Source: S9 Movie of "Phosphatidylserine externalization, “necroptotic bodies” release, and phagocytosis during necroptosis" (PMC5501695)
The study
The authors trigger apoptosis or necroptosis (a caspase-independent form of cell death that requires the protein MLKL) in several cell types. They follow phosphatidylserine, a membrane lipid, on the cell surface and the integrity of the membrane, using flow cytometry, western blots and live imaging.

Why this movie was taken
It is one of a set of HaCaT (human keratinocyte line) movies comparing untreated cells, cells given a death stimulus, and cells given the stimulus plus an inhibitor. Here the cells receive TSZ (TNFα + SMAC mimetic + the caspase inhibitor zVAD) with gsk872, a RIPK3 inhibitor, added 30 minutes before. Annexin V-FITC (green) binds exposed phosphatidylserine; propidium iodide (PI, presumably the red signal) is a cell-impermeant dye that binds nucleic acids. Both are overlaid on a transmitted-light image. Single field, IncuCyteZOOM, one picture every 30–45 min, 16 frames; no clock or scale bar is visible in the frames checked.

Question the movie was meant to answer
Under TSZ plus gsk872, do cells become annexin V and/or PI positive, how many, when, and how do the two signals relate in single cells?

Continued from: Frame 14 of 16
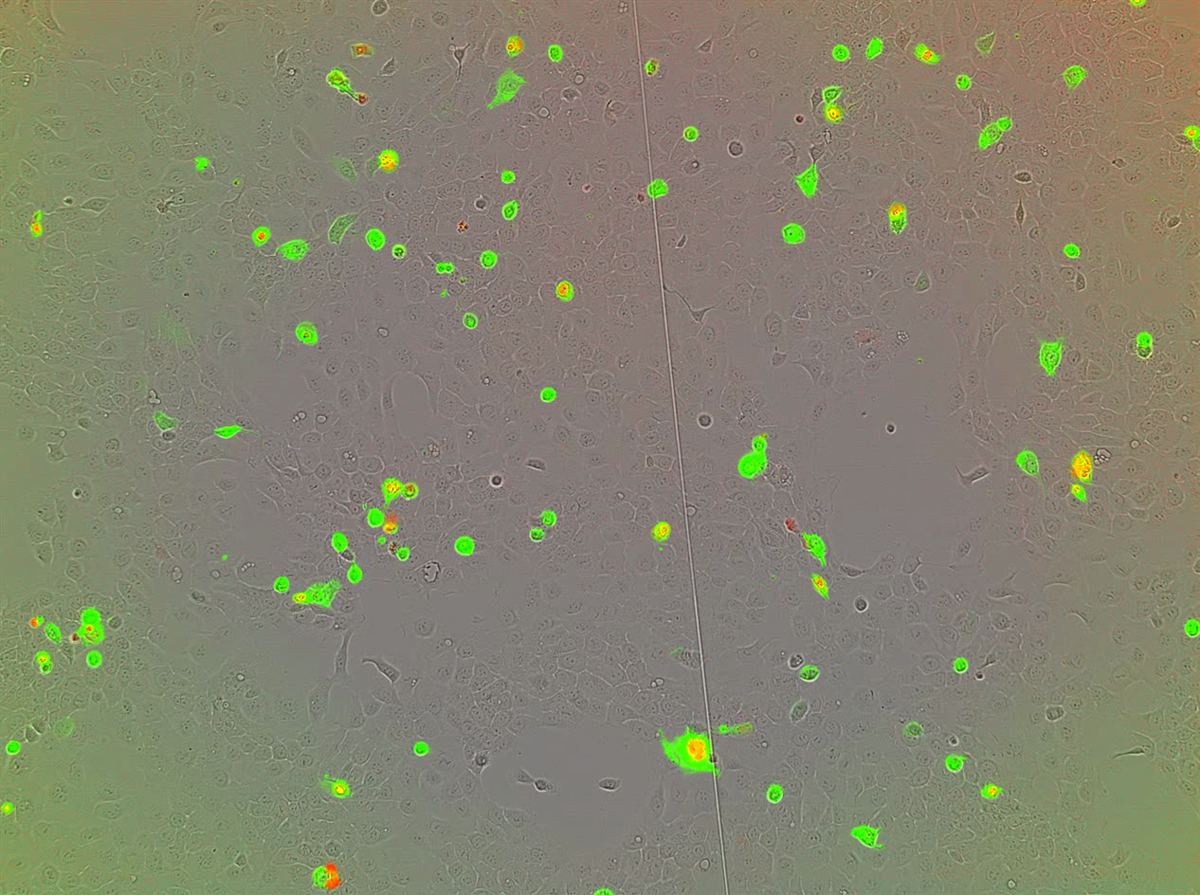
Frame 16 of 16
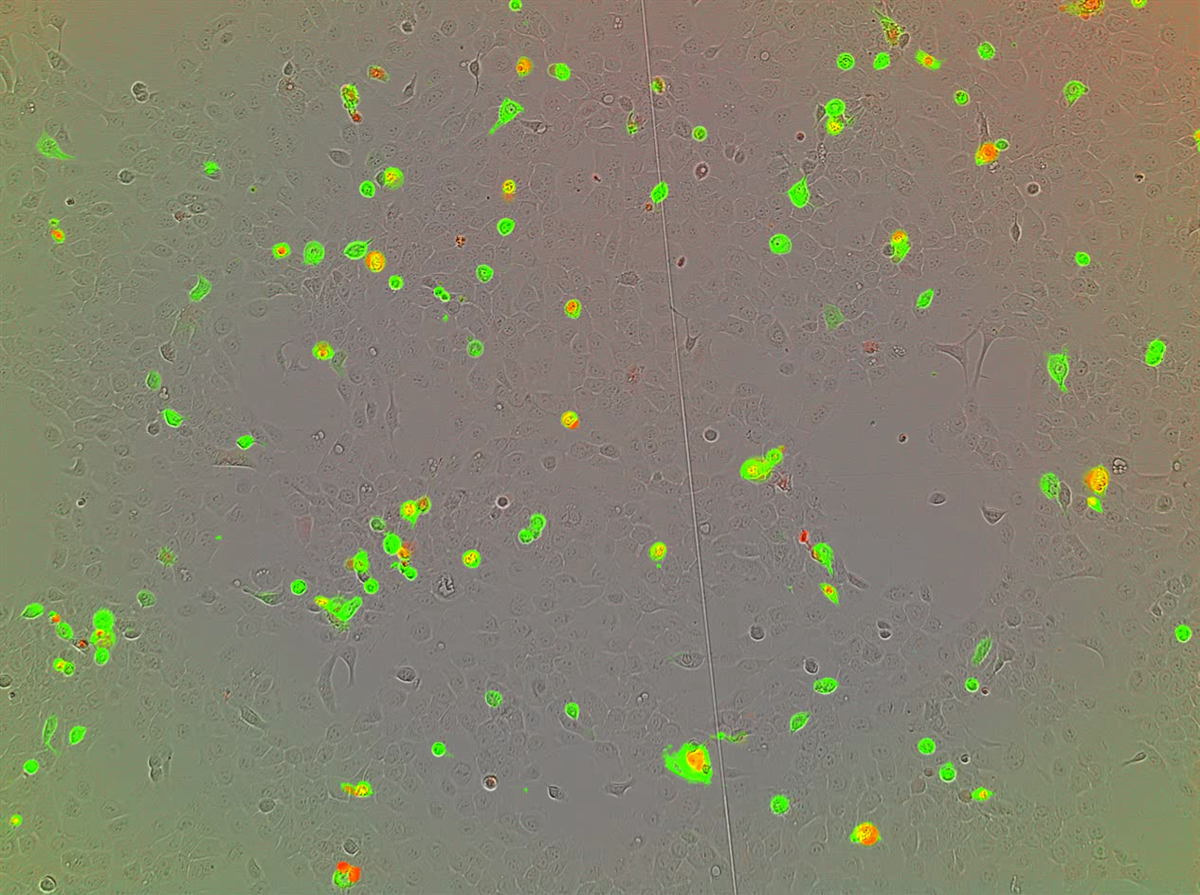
Permeabilization continues to catch up with phosphatidylserine exposure, and new keratinocytes are still entering the first step as the movie ends. About eight annexin V-positive cells without clear PI become PI-positive over these two intervals. They include a star-shaped cell that also contracts and a round cell near the central gap whose nucleus fills only six intervals after it was first labelled; those that could be traced had waited five to seven intervals, roughly 2.5–5 h. Other equally bright cells still exclude PI, so the delay varies from cell to cell.

Two spread, unlabelled cells in the lower sheet become faintly annexin V-positive, then bright and compact one interval later. A faint spread cell in the upper sheet brightens, contracts and rounds up. Contraction thus accompanies exposure and can precede PI entry.

The faint cell near the large permeabilized one has lost almost all its label and stays spread, which fits reversed exposure but does not prove recovery.

Roughly a hundred cells or bodies are now positive, about forty with PI, yet most of the sheet excludes both probes. TSZ alone ends with nearly 400 positives, most with PI, and an untreated sheet with about 45. Gsk872 therefore delays and reduces the death strongly but does not abolish it.

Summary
Living keratinocytes keep phosphatidylserine inside and exclude PI. TSZ is designed to drive RIPK1–RIPK3–MLKL signalling that breaks this state, and gsk872 blocks RIPK3 kinase. No clock is visible, so times are ranges counted from frame 1.

For the first 2–3 h (frames 1–5) the sheet stayed almost entirely unlabelled, apart from scattered, mostly already failing cells and one large permeabilized cell. At about 3–4.5 h (frame 7), two spread cells exposed phosphatidylserine. Until about frame 8 the count matched an untreated sheet, while TSZ alone had already labelled over a hundred cells. By 4–6 h (frame 9), exposure was appearing in many scattered cells, often going from faint to bright within one interval. Many then contracted or rounded up.

PI entry lagged. A few exposing cells permeabilized around 5–8 h (frames 11–12), then about twenty more by the end (7.5–11 h, frame 16). Around a hundred cells or bodies were then annexin V-positive, many still excluding PI, while most of the sheet remained unlabelled. Cells under gsk872 therefore died late, partially and out of step with one another.

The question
Largely answered. About thirty-five cells or bodies bind annexin V by frame 9, about seventy by frame 12 and a hundred by frame 16; about forty of these also carry PI at the end. In 22 cells followed, annexin V always came first and PI two to seven intervals later (median five, about 2.5–3.8 h); many showed no PI before the movie ended. Cells labelled at the start cannot be ordered.

Compared frame for frame, TSZ alone ends with nearly 400 positives and about 280 with PI, starting about four frames earlier. Untreated cells end at about 45, TSZ plus the RIPK1 inhibitor nec1s at about 30, and TSZ plus the MLKL inhibitor NSA at about 45. Gsk872 thus delays and greatly reduces death, but less completely than either other inhibitor. These are single fields with different starting debris and presumably the same start time.

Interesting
1. Death escaping gsk872 looks like TSZ death: smooth cells fill with annexin V and round up. TNFα plus SMAC mimetic instead fragments the cells. Because nec1s and NSA hold TSZ near the untreated level, incomplete RIPK3 inhibition is the simplest reading. Some RIPK3 inhibitors can themselves promote RIPK1–caspase-8 apoptosis [PMC4887535], but zVAD is present and these cells do not bleb apart. The pathway remains a guess. Test with a gsk872 dose series, phospho-MLKL staining, gsk872 plus NSA, and gsk872 alone.

2. Membranes may hold longer under gsk872. Across the population, PI follows annexin V by about five intervals here and two to three under TSZ alone, and lags differ widely between equally bright cells. A weak MLKL signal might let ESCRT-III repair, known to delay MLKL-driven rupture [PMC9622947], keep pace. The long, variable lag is well supported; the comparison is rough and the mechanism untested. Test with single-cell lags in both conditions, ESCRT-III depletion and a CHMP4B reporter.

3. One faintly annexin V-positive spread cell near the large permeabilized cell peaked at frame 11, then lost over 95% of its label by frame 16 while staying spread and in focus. It may have shed or re-internalized exposed lipid and survived. In other work, annexin V-positive necroptotic cells could still be rescued by NSA [PMC6551822]. The loss is clear, but this is one cell and survival is unproven. Test by sorting annexin V-positive, PI-negative cells, removing the stimulus and measuring regrowth.

